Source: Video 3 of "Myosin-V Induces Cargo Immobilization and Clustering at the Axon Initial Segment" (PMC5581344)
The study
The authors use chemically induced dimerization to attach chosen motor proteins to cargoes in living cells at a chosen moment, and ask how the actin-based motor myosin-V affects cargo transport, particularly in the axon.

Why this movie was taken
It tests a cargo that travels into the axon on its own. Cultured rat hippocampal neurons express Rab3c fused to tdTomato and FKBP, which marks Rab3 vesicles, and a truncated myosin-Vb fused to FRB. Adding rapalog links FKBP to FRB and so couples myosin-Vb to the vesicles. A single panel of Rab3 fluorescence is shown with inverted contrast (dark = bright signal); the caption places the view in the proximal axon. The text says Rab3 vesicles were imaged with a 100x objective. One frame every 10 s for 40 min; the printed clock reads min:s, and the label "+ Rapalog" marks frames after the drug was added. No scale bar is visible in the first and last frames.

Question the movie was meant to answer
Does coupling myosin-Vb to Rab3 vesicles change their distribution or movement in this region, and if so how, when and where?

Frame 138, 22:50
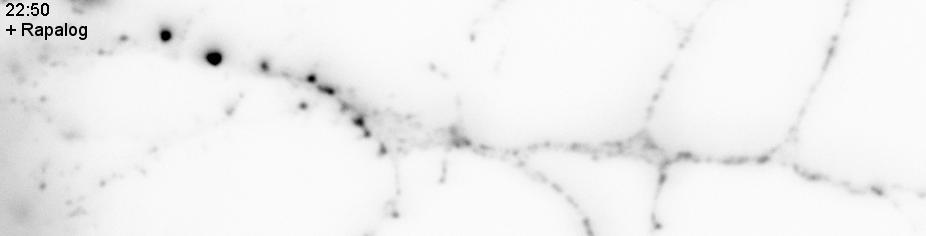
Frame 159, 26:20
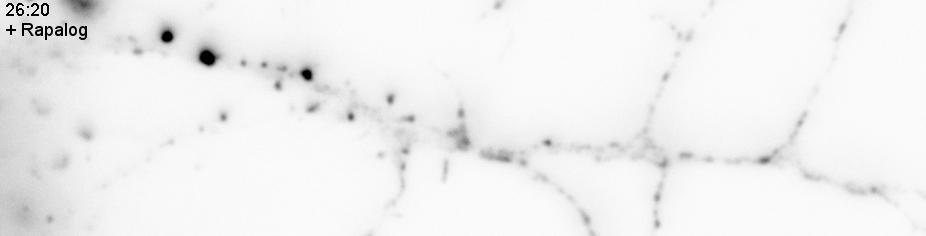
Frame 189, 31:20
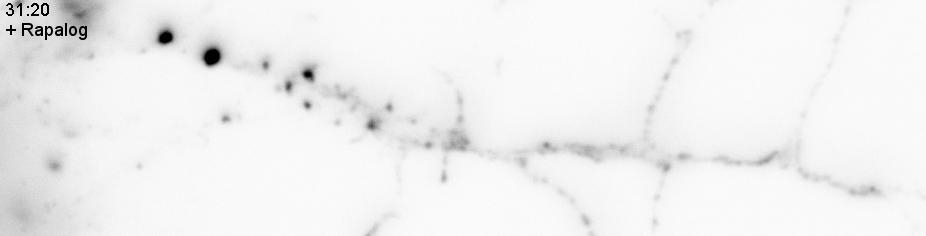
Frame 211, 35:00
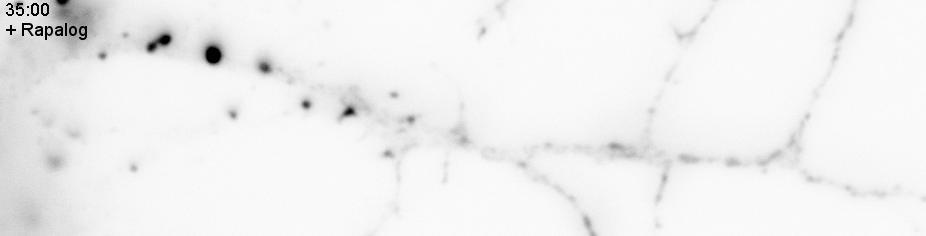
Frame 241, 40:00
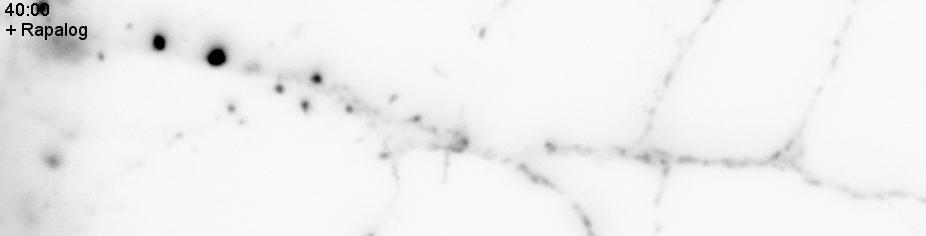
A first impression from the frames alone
The proximal axon may act as a partial gate while distal traffic continues on recycled vesicles. Frames: from 21:40 the shaft around the two large clusters is pale, with few puncta on their soma side, while moving puncta remain farther out. The notes' measurements give roughly half the baseline in the distal main shaft and an unchanged soma-side total. Inference: clusters near the axon entry could trap vesicles from both directions, so distal movement would persist on a shrinking, recirculating set. This would separate a block of supply from an arrest of motors. Bleaching, focus and loss out of view remain alternatives.

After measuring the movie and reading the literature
Vesicle clumps form; the gate remains unproven
In one nerve cell, attaching an actin-gripping motor to vesicles made them pile up near the start of the axon while the farther axon paled unevenly and kept flickering, but images every 10 seconds cannot show whether vesicles pass the clumps or where the remaining ones come from.

The gate cannot be tested in this movie, and that comes first. The figure's scale bar makes the two big clumps about 3 um apart. A vesicle at an ordinary ~1 um/s crosses them between frames taken 10 s apart. Distal vesicles carry no mark of origin or return, and no other movie supplies a bleaching-matched Rab3 control.

What is seen, in one neuron: after myosin-V is coupled to Rab3 vesicles, two large clumps grow near the axon entry, their area rising from 3 to 516 pixels. Four clear mergers were found in the frames inspected. One soma-side punctum and one punctum from the gap were absorbed; none of the four came clearly from the distal side, and one later contact is ambiguous. Capture from both directions is thus not shown. Puncta vanish from the gap after about 21:40, and planted spots of half typical brightness were always found there, though dim ones were often missed. The soma-side total is not unchanged: it rises, falls and rises again.

The distal axon pales unevenly. The main shaft ends at 0.39-0.52 of its start. Blurred soma haze ends at 0.51-0.60 and had begun to decline before rapalog. Against four such references, 4 of 7 distal segments keep an excess loss and 3 of 7, including the farthest, do not. The stretch immediately behind the clumps is 0.90-1.07. This does not follow the simple order expected if supply from the entry were cut. An early emptying of the dark hub, with a pulse into the shaft at 6-7 min, offers another source of unevenness. Against a bleaching account, the nearer shaft did not decline in the pre-drug minutes, and the hub and one branch fall to about half of any reference. Soma haze may also lose vesicles to somatic clumps. Distal motion persists in relative terms, 0.16 before and 0.21-0.28 late, while its absolute size falls with the signal.

The source paper already reports proximal clusters with distal motility apparently unaffected, shows fast kymographs from both regions, places clusters on actin patches, notes scarce distal myosin-V and calls the initial segment a vesicle filter. Its no-rapalog axon also seems to pale, judged by eye. Axonal circulation of dense-core vesicles is established elsewhere. What remains new would be depletion behind an induced trap with a recycling remainder; cause and mechanism are untested here. I rate the observation partly confirmed, the interpretation undecided and the interest low.

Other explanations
1. Supply gate plus recirculating distal set (first reader), about 20%. For: gap and soma side poor in puncta after frame 130; excess loss in 4 of 7 distal segments; Fig. 3C proximal kymographs lose clear long diagonal runs after rapalog. Against: 3 of 7 segments, including the farthest, show no excess loss; the stretch right behind the clusters is 0.90-1.07, although captured puncta sit there; 0 of 4 clear mergers came from the distal side; peroxisomes can still run out after rapalog (Fig. 2C). Untested: at an assumed ~1 um/s a vesicle moves ~10 um, about 150 px, between frames and so crosses the 45-px pair unseen (scale from Fig. 3B bar).

2. Bleaching or display alone explains the paling, about 15%. For: soma haze fits one exponential (tau 71 min) and slopes -1.3%/min before the drug; the Supp Fig 2A no-rapalog axon looks paler by 60 min, by eye. Against: hub 0.44-0.52 and one branch 0.51-0.60 after division.

3. Distal vesicles mainly return into the clusters, about 10%. Against: no clear distal-side absorption; display-linear cluster gain about 99k units against over 600k lost in view. Saturation and bleaching weaken that comparison.

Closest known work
PMC5581344 (source, opened), nearest: same proximal clusters, persisting distal motility and filter idea. Left over: distal intensity behind the trap, flux through it and vesicle recycling, none established here.

PMC12772503 (opened at passages): its introduction cites dense-core vesicles circulating through axonal arbors and reversing distally and in the proximal axon. Same: a circulating pool with a proximal turning point. Differs: Drosophila dense-core vesicles, adaptor mutants, no myosin trap.

PMC7578807 (opened at passages): recycling synaptic vesicles travel along axons on actin, consistent with myosin V. Same: distal traffic need not come fresh from the soma. Differs: no block at axon entry.

PMC10657820, PMC7186529, PMC4814528: search openings only; retrograde net flux of recycled vesicles, and the AIS as cargo filter or site of retrieval.

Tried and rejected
Flux counting from kymographs: rejected, 10-s sampling aliases fast runs. Distal defocus: rejected, sharpness flat. Halo hiding gap puncta: rejected for normal brightness by spot injection, not for dim ones. Choice of soma reference: four regions tried; the 4-of-7 split holds, though one branch reaches 0.80 with the fourth. Mass balance: not a test, because cores saturate and display linearity is unknown. Video 2 as distal test: beyond-cluster signal at background. Supp Fig 2A controls could be viewed but not measured.

